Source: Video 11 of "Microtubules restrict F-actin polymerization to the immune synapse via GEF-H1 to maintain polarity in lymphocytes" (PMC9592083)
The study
The authors bring mouse B cells into contact with oil droplets coated with antigen (F(ab')2 anti-mouse IgG, which engages the B cell receptor). The droplet stands in for an antigen-presenting cell. They film the cells and test the roles of actin and microtubules using drugs and other perturbations.

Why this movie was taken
It belongs to a migration test. IIA1.6 cells (a mouse IgG+ B lymphoma line) were mixed with droplets, then placed on a BSA-coated glass-bottom dish at 37°C. They were treated with DMSO (control) or nocodazole, which depolymerises microtubules (5 µM, 1 h pretreatment in the other experiments). Imaging is bright field with no fluorescent marker, 20x objective. The methods give one image every 4 min, starting 30-45 min after cells met droplets. The file seems to show separate clips in turn, with different crops; which treatment each of the two supplied frames shows is not labelled. A clock is printed, but its units are not stated. Scale bar 10 µm.

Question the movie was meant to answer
How do B cells in contact with a droplet move over the surface, with and without nocodazole?

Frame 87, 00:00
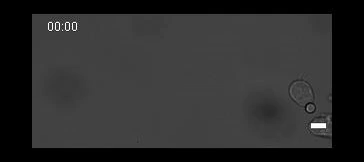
A B lymphocyte that captures antigen through its B cell receptor builds an immune synapse at the contact. From other work, receptor signalling remodels actin there, and the centrosome moves toward the synapse, bringing lysosomes that help extract antigen. Here the anti-IgG-coated droplet stands in for the presenting cell, and because it is free to move, a crawling cell could carry it along. Crawling depends on actin protrusion and myosin contraction. Microtubules can restrain contraction: in other cells, their loss releases the RhoA activator GEF-H1, which raises actomyosin contractility (PMC7399486). Nocodazole therefore tests whether microtubules keep a synapse-engaged B cell still or support its movement.

The opening title card reads DMSO, so this is a control cell whose microtubules should be intact. One IIA1.6 cell holds a single droplet, about 7 µm across, at one end. The cell is ovoid, roughly 16 by 19 µm, and narrows toward the contact, so its shape already has an axis aligned with the droplet. Faint hair-like extensions at the opposite pole may be thin protrusions or retraction fibres. A second, elongated cell lies close by, just beyond the droplet. The cell shows no obvious large blebs. One frame cannot show whether it is migrating or which end would lead.

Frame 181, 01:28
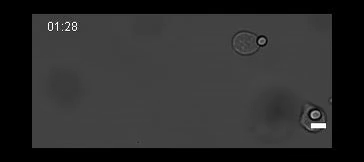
The droplet-bearing B cell migrates persistently with its synapse at the rear. If the clock reads hours:minutes, as its 4-min multiples suggest, the cell travels about 48 µm net in 88 min, roughly 0.55 µm/min, with faster spells around 00:28-00:44 and again from 01:20. The pole opposite the droplet leads, so the hair-like extensions noted there at 00:00 were more likely protrusions than retraction fibres.

As the path bends, the droplet's position swings round the cell so that it stays behind. This suggests that one front-rear axis is maintained, probably with actin-driven protrusion in front and myosin contraction behind, while receptor-antigen bonds tow the load. The cell lengthens early, then rounds up yet keeps advancing without obvious large blebs.

The neighbouring cell or cells shift differently and change shape repeatedly, one wrapping an arm around a droplet at 00:44 and raising several small surface bumps at 00:56-01:00 and 01:12, which argues against shared drift. These are also DMSO cells, so an active, bumpy cortex does not by itself require microtubule loss.

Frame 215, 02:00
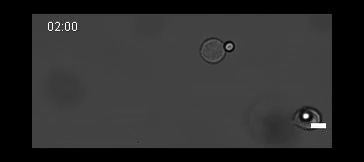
The droplet-bearing B cell takes one strong crawling step, then stalls and loses its polarity. From 01:28 to 01:48 its body advances about 27 µm, roughly 1.3 µm/min and more than twice its earlier average. At first it outruns the droplet, so by 01:40 the rear stretches into a narrow neck ending at the synapse. By 01:48 the neck has shortened and the droplet has caught up while the body was still advancing. Rear actomyosin contraction probably drives this retraction, and the synapse evidently holds under the load. The cell then becomes nearly spherical and, by 02:00, has slipped back about 4-5 µm. Front protrusion has probably collapsed or adhesion weakened; rounding before mitosis is possible but untested. The migration I called persistent is therefore interrupted.

The neighbouring cell, in the same clip, also carries a droplet but keeps no stable axis. Its body swings to one side of a droplet that moves only a few micrometres, then returns beneath it, while irregular bumps, either blebs or ruffles, come and go. Its cortex is active without net travel. Both cells belong to the DMSO control, so pivoting and surface bumps can occur with microtubules presumably intact.

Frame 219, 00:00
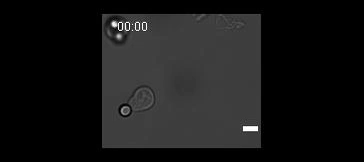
This is a new clip with a different B cell, so the change from the rounded, stalled cell at 02:00 is not a response over time. The clip follows the DMSO card without another card, so this is a second control cell. It has already built a stable enough contact to hold one droplet of similar size, roughly 8 µm across, and its body is polarised along that axis: a broad, smooth rounded pole lies opposite the synapse, and the cell tapers like a teardrop to the droplet, about 20 µm long overall.

The taper resembles the first cell's shape at its own 00:00 and, more mildly, the neck it formed when its body outran its load. The cell may therefore be crawling away with the synapse at its rear, but cortical tension pulling toward the contact could give the same shape without travel.

No large blebs are evident, so the outline shows no overt sign of excess contractility, as expected if microtubules are intact. Displacement over the coming frames will test whether this axis drives movement.

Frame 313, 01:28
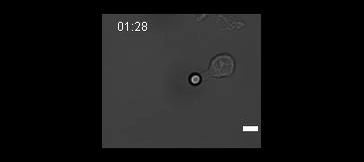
This B cell migrates with its synapse at the rear and accelerates, which answers the question left open at 00:00: its axis does accompany travel. Read as hours:minutes, the clock gives about 56 µm for the body in 88 min, roughly 0.6 µm/min, close to the first cell. Up to 00:28 the cell barely advances while the droplet swings around its rear; it then quickens from about 0.4 to 1.4 µm/min by 01:12-01:28. Fixed debris nearby rules out stage drift.

As the cell speeds up, the droplet lags and the rear is drawn into a longer, thinner neck, so body and droplet centres sit about 20 µm apart, against 14 µm at the start. The neck probably carries tension between front traction and droplet drag, with receptor-antigen bonds holding. The front stays without large blebs and is mostly smooth, although it is briefly indented at 01:16; polarised actomyosin probably drives it. The two tracked control cells thus have similar average speeds and the same synapse-at-rear arrangement.

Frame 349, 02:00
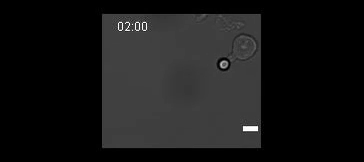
The B cell reels in its lagging droplet, then keeps crawling with the synapse at the rear, but more slowly. From 01:28 to 01:36 the droplet moves about 10 µm while the body moves about 7 µm, so the spacing between their centres falls from about 20 to 16 µm. Actomyosin contraction or elastic recoil of the neck probably pulls the load forward. At 01:32 the neck is too faint to resolve, but the droplet's continued advance shows that the tether holds.

The body then slows to roughly 0.3-0.6 µm/min, so the acceleration I described was a transient burst. A short, narrow stalk still joins body and droplet, and pivots late in the interval without ending travel. Unlike the first cell, this one becomes rounder yet does not stall or slip back: it gains about 18 µm in 32 min, with a smooth outline. Its front-rear axis therefore persists across the two hours of this control clip.

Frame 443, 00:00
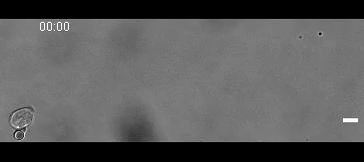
This is a different B cell, labelled nocodazole by the title card before the clip, so its microtubules should be largely depolymerised, although bright field cannot confirm this. The cells described earlier were shown under the DMSO card and serve as controls.

At this first time point, the cell holds one droplet about 7 µm across on a short, narrow stalk, so receptor-antigen attachment is present despite the drug. Its oval body, about 17 by 13 µm, is elongated obliquely to the contact rather than tapering smoothly into it. A small cap at the far pole may be a ruffle, protrusion or bleb.

If microtubule loss frees GEF-H1 here too, RhoA-driven contractility should rise, either fuelling faster crawling or destabilising the front-rear axis with blebs. In T cells, nocodazole raised RhoA activity and caused blebbing and frequent turning without significantly changing speed (PMC2808253). No extensive blebbing is evident here, and one time point cannot show speed or direction.

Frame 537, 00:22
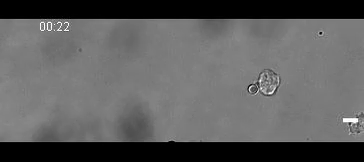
The nocodazole-treated B cell travels far with its synapse at the rear, covering about 160 µm net. This clip holds 31 images, the same number as each two-hour control clip, so its clock probably counts images; at the stated 4-min interval the speed is about 1.8 µm/min, roughly threefold above the controls. If the clock were true minutes it would be near 7 µm/min. The cell advances in bursts, nearly stalls between 00:11 and 00:14, then makes its longest run, about 45 µm, after 00:18.

The droplet swings behind the cell by 00:04 and stays opposite its heading as the path bends, so polarity and the receptor-antigen tether survive the drug. The leading pole pushes out pointed lobes at 00:03 and 00:09; during the stall the body becomes angular and lobed, and a small bump, bleb or ruffle, sits away from the synapse at 00:18. GEF-H1 release may raise RhoA-driven contractility without destroying this cell's axis.

Granular, apparently unattached cells and out-of-focus bodies cross the field in the opposite direction, shifting roughly 30-75 µm per image, while fixed debris stays put. Flow is therefore present, but the cell moves against it and must be crawling. The current also points from cell to droplet, so it could help hold the droplet behind. Cells near the field's edge stall and advance in the same direction as this one, again opposite to the drifting bodies.

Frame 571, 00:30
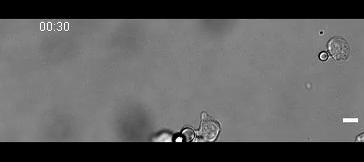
The nocodazole-treated B cell keeps towing its droplet in bursts, covering about 50 µm net with its synapse at the rear, or about 1.6 µm/min at 4 min per image. It slows between 00:23 and 00:26, then steps roughly 14 µm just before 00:28 and as far again by 00:30.

During the slow spell it pushes out one bright, rounded bulge on its flank at 00:24, away from the synapse but on the same side of the body. It has gone by 00:25, leaving an indentation there. This brief outgrowth looks like a bleb, which would fit high cortical pressure, but it does not shift the axis: the cell resumes its heading. The body-droplet spacing drops to about 7-9 µm at 00:25-00:26 and lengthens again to 12-13 µm in the fast steps, as expected if front traction pulls ahead and rear contraction or recoil draws the load in.

Nearby cells in a clump change places while this cell stalls, and one ends with a pointed protrusion away from its droplet-bearing side, so they too move by themselves rather than with one uniform flow.

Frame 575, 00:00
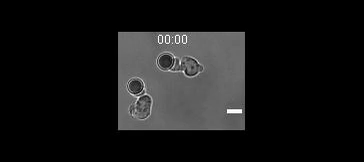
Two new B cells begin this clip, so nothing here continues the cell seen at 00:30. The clip follows the nocodazole card, so both cells are probably drug-treated, though nothing in the frame confirms it.

Each cell holds one droplet, about 10-11 µm across and larger than the earlier loads. One cell joins its droplet through a broad segment about 5 µm long, set off from the body by a constriction, and carries a small, knob-like bump at the pole opposite the synapse. The other has a shorter collar at the contact and a wider bulge on its flank. The bumps could be blebs, which would fit raised RhoA-driven contractility after GEF-H1 release, or actin-rich ruffles. The constriction likewise suggests a contractile ring of cortex, but a stretched rear would look similar.

The polar bump lies on the droplet axis, whereas the flank bulge lies off it. If the bumps mark the fronts, the first cell should tow its droplet directly behind, while the second should turn or pivot.

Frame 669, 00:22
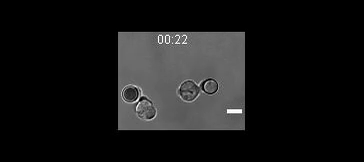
These B cells keep hold of their antigen droplets but turn their activity mainly into pivoting and shape change. Each body moves about 4-5 µm per image, more than the roughly 2.5 µm of the controls, though pivoting inflates this. One body covers about 100 µm of path yet ends only about 16 µm from its start, its droplet swinging roughly 155° around it, first between 00:11 and 00:14 and then sharply sideways after 00:18. The other covers a similar path while swinging back and forth beside its droplet, with only about 3 µm net displacement. My prediction of straight towing failed; the polar knob had gone by 00:03, reappeared at 00:04 and vanished again.

At 00:19 the two cells reach toward each other and their bodies touch, each with its droplet on the outer side; by 00:20 they have separated. The contact is brief and does not bind them, but it coincides with one droplet's first sideways swing.

Transient lobes at 00:07-00:10, and constrictions that persist or reform beside the synapse, point to an active cortex whose contractions repeatedly shift the front. Freed GEF-H1 could be raising RhoA activity, but weak adhesion could also allow pivoting. Their different motions argue against uniform flow. The earlier treated cell covered about 160 µm over the same clock interval, so its stable axis is not general, although its droplet was smaller.

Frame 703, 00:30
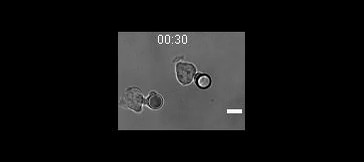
Both B cells keep reorienting while their synapses hold, and neither turns this into much travel. The cell nearer the field's edge spins: its droplet sweeps roughly 260° around it by 00:28, then partly reverses, so at least 40 µm of body path yields only about 10 µm net. At 00:25 its neck stretches, with a cap of cell material left on the droplet, then shortens as the body swings round. This suggests a tether under tension, relieved by contraction or recoil.

The other cell's body shifts about 15 µm by 00:28, with the droplet briefly on the trailing side around 00:26, but the droplet itself ends within a few micrometres of where it began. The cell has therefore swung round its load rather than towed it, and it then turns sharply. By 00:30 the spinning cell has a ragged edge away from the synapse, either ruffles or blebs. A faint strand beside the other cell's far pole may be drifting debris, since a similar strand lies free in the medium at 00:29.

If microtubules are depolymerised, poorly confined RhoA activity could keep relocating the front. One droplet's contrast flips while the other's stays mostly dark, suggesting it changes height, so weak adhesion or droplet buoyancy could contribute to the swinging.

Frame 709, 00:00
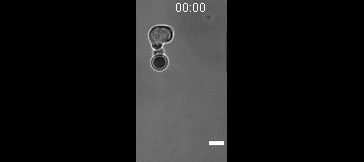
Another B cell begins here, so the ragged edges and spinning at 00:30 do not carry over. The clip still follows the nocodazole card, so this cell is probably drug-treated, but the frame does not label it.

The cell is already strongly polarised toward its antigen: a rounded body about 17 by 13 µm narrows into a two-part neck about 7 µm long that ends on a droplet of roughly 11 µm. A dark, pinched knob adjoins the body, and a paler segment meets the droplet. This resembles the constrictions in the previous pair, so a segmented neck recurs in this part of the movie. Contractile cortex, perhaps boosted by GEF-H1 and RhoA, could pinch it; a rear stretched by the load, or a bleb or membrane fragment at the synapse, could look similar.

The body bulges to one side of the neck, while its outline stays smooth. If that bulge is the front, the cell should turn off the droplet axis before towing.

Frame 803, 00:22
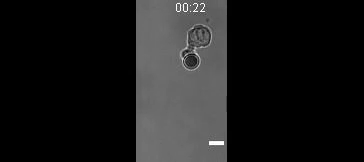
The B cell first tows its droplet, then loses its direction and pivots while the synapse holds. By 00:05 the droplet has swung in behind as the body moves toward the side where it bulged, as I predicted, and by 00:07 the body is about 25 µm from its start. Between 00:06 and 00:08 cell and droplet then change places: the droplet passes close against the body and ends on the opposite side of it. Afterwards the body covers about 50 µm of path for only a few micrometres net, and the droplet sweeps back most of the way it came.

The neck stays drawn out at first, with centres about 17-18 µm apart, disappears from view as droplet and body overlap at 00:07, then re-extends to about its original length by 00:20. Contraction or recoil may reel the load in, but the droplet's changed contrast suggests that it also moves out of plane, so part of the shortening may be projection.

Lobes appear opposite the synapse at 00:15; by 00:18 a pale, rounded, organelle-poor bulge there looks like a bleb. It has gone by 00:20, and another pale lobe rises at a different place by 00:21 and is lost by 00:22. Blebs thus seem to form and retract at shifting sites, each lasting no more than an image or two. This fits high cortical pressure from RhoA-driven myosin, if microtubules are lost, with the front poorly confined.

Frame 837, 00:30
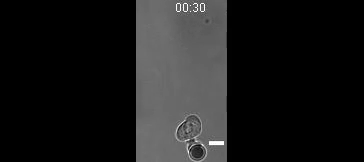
The B cell stops pivoting and travels almost straight, but with its synapse now leading. It moves in bursts, pausing around 00:23-00:24 and again near 00:28-00:29, and body and droplet end about 60 µm on, or roughly 1.9 µm/min if each clock tick is one 4-min image. The droplet stays ahead, and spacing between centres holds near 15-17 µm, so the neck and receptor-antigen bonds survive the reversal.

The cell could be pushing its load, with RhoA-driven contraction at the new rear; the body is smooth and round at 00:26, then becomes two-lobed and indented opposite the synapse by 00:30. Flow could instead carry a weakly attached cell along behind its droplet: the body fades at 00:28, as if thinning or leaving focus, then sharpens again. Against free drift, unattached bodies in the first nocodazole clip moved 30-75 µm per image, whereas this cell moves at most about 13 µm and pauses; but the current here is unknown. A speck that stays put argues against stage drift only if it lies on the dish.

Trailing synapses are therefore not universal here, and the directional loss I described was temporary. Under nocodazole, travel and a fixed front seem separable, but active crawling remains unproven.

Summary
A B cell binds antigen through its B cell receptor and builds a synapse, which here tethers a free droplet while actin and myosin move the cell. In the first two clips, labelled DMSO, tracked cells crawl with the synapse at the rear at about 0.6 µm/min to 01:28. One then takes a fast step, rounds up and stalls by 02:00, while the other keeps going; a control neighbour of the first pivots with surface bumps and little travel.

In the nocodazole clips, one cell tows its droplet about 160 µm by 00:22, synapse trailing, against a current that carries unattached bodies the other way. Two others pivot and spin through 00:30 with small net displacement, touching briefly at 00:19. The last tows, flips round its droplet at 00:06-00:08, blebs at shifting sites, then travels about 60 µm between 00:22 and 00:30 with its synapse leading. All followed contacts hold. Loss of microtubules could free GEF-H1 and let RhoA-driven contractility relocate the front, but no frame here shows these molecules. In companion films of the same study, F-actin gathers at the synapse in a DMSO cell, while a nocodazole-treated cell forms blebs and shifting actin patches away from it; one expressing dominant-negative RhoA stays round.

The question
The movie answers partly. Both tracked control cells mostly keep one front-rear axis with the synapse behind (01:28). Nocodazole does not abolish travel or attachment: one cell migrates far (00:22 in its clip). Three of the four treated cells followed reorient strongly (00:30 in the pair; 00:07-00:30 in the last clip), suggesting that microtubules help stabilise direction more than they permit movement. T cells given nocodazole likewise keep their speed but turn often, through RhoA/ROCK (PMC2808253).

All clips hold 31 images, so 00:30 in the treated clips is probably an image count and lasts as long as 02:00 in the controls. The far-travelling cell then moves at about 1.8 µm/min, threefold faster than controls. Few cells prevent a firm comparison, and droplet size is a confound: the three reorienting cells hold 10-11 µm droplets, while the persistent treated cell and the controls hold 7-8 µm ones.

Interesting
1. The synapse can trail or lead. The last treated cell moves behind its droplet to 00:30, which could mean that the front has relocated, or that flow carries both. I am confident of the reversal but unsure of its cause. Imaging LifeAct and myosin, with free droplets as flow markers, would test this.

2. Necks stretch and shorten while the synapse holds, in the controls (01:28-01:36) and after nocodazole (00:25 in the pair). The neck may be a tensed tether whose pulling could aid antigen extraction. I am fairly sure of the length changes, less so of active contraction, since recoil or projection could contribute. Laser cutting, blebbistatin and antigen tension sensors would separate these.

3. Constricted, segmented necks recur beside the larger droplets in the treated clips, and a cap of cell material moves with the droplet. They might be contractile rings, or simply reflect droplet size; confidence is low. Imaging myosin and membrane across matched droplet sizes, with and without nocodazole and GEF-H1 silencing, would tell.

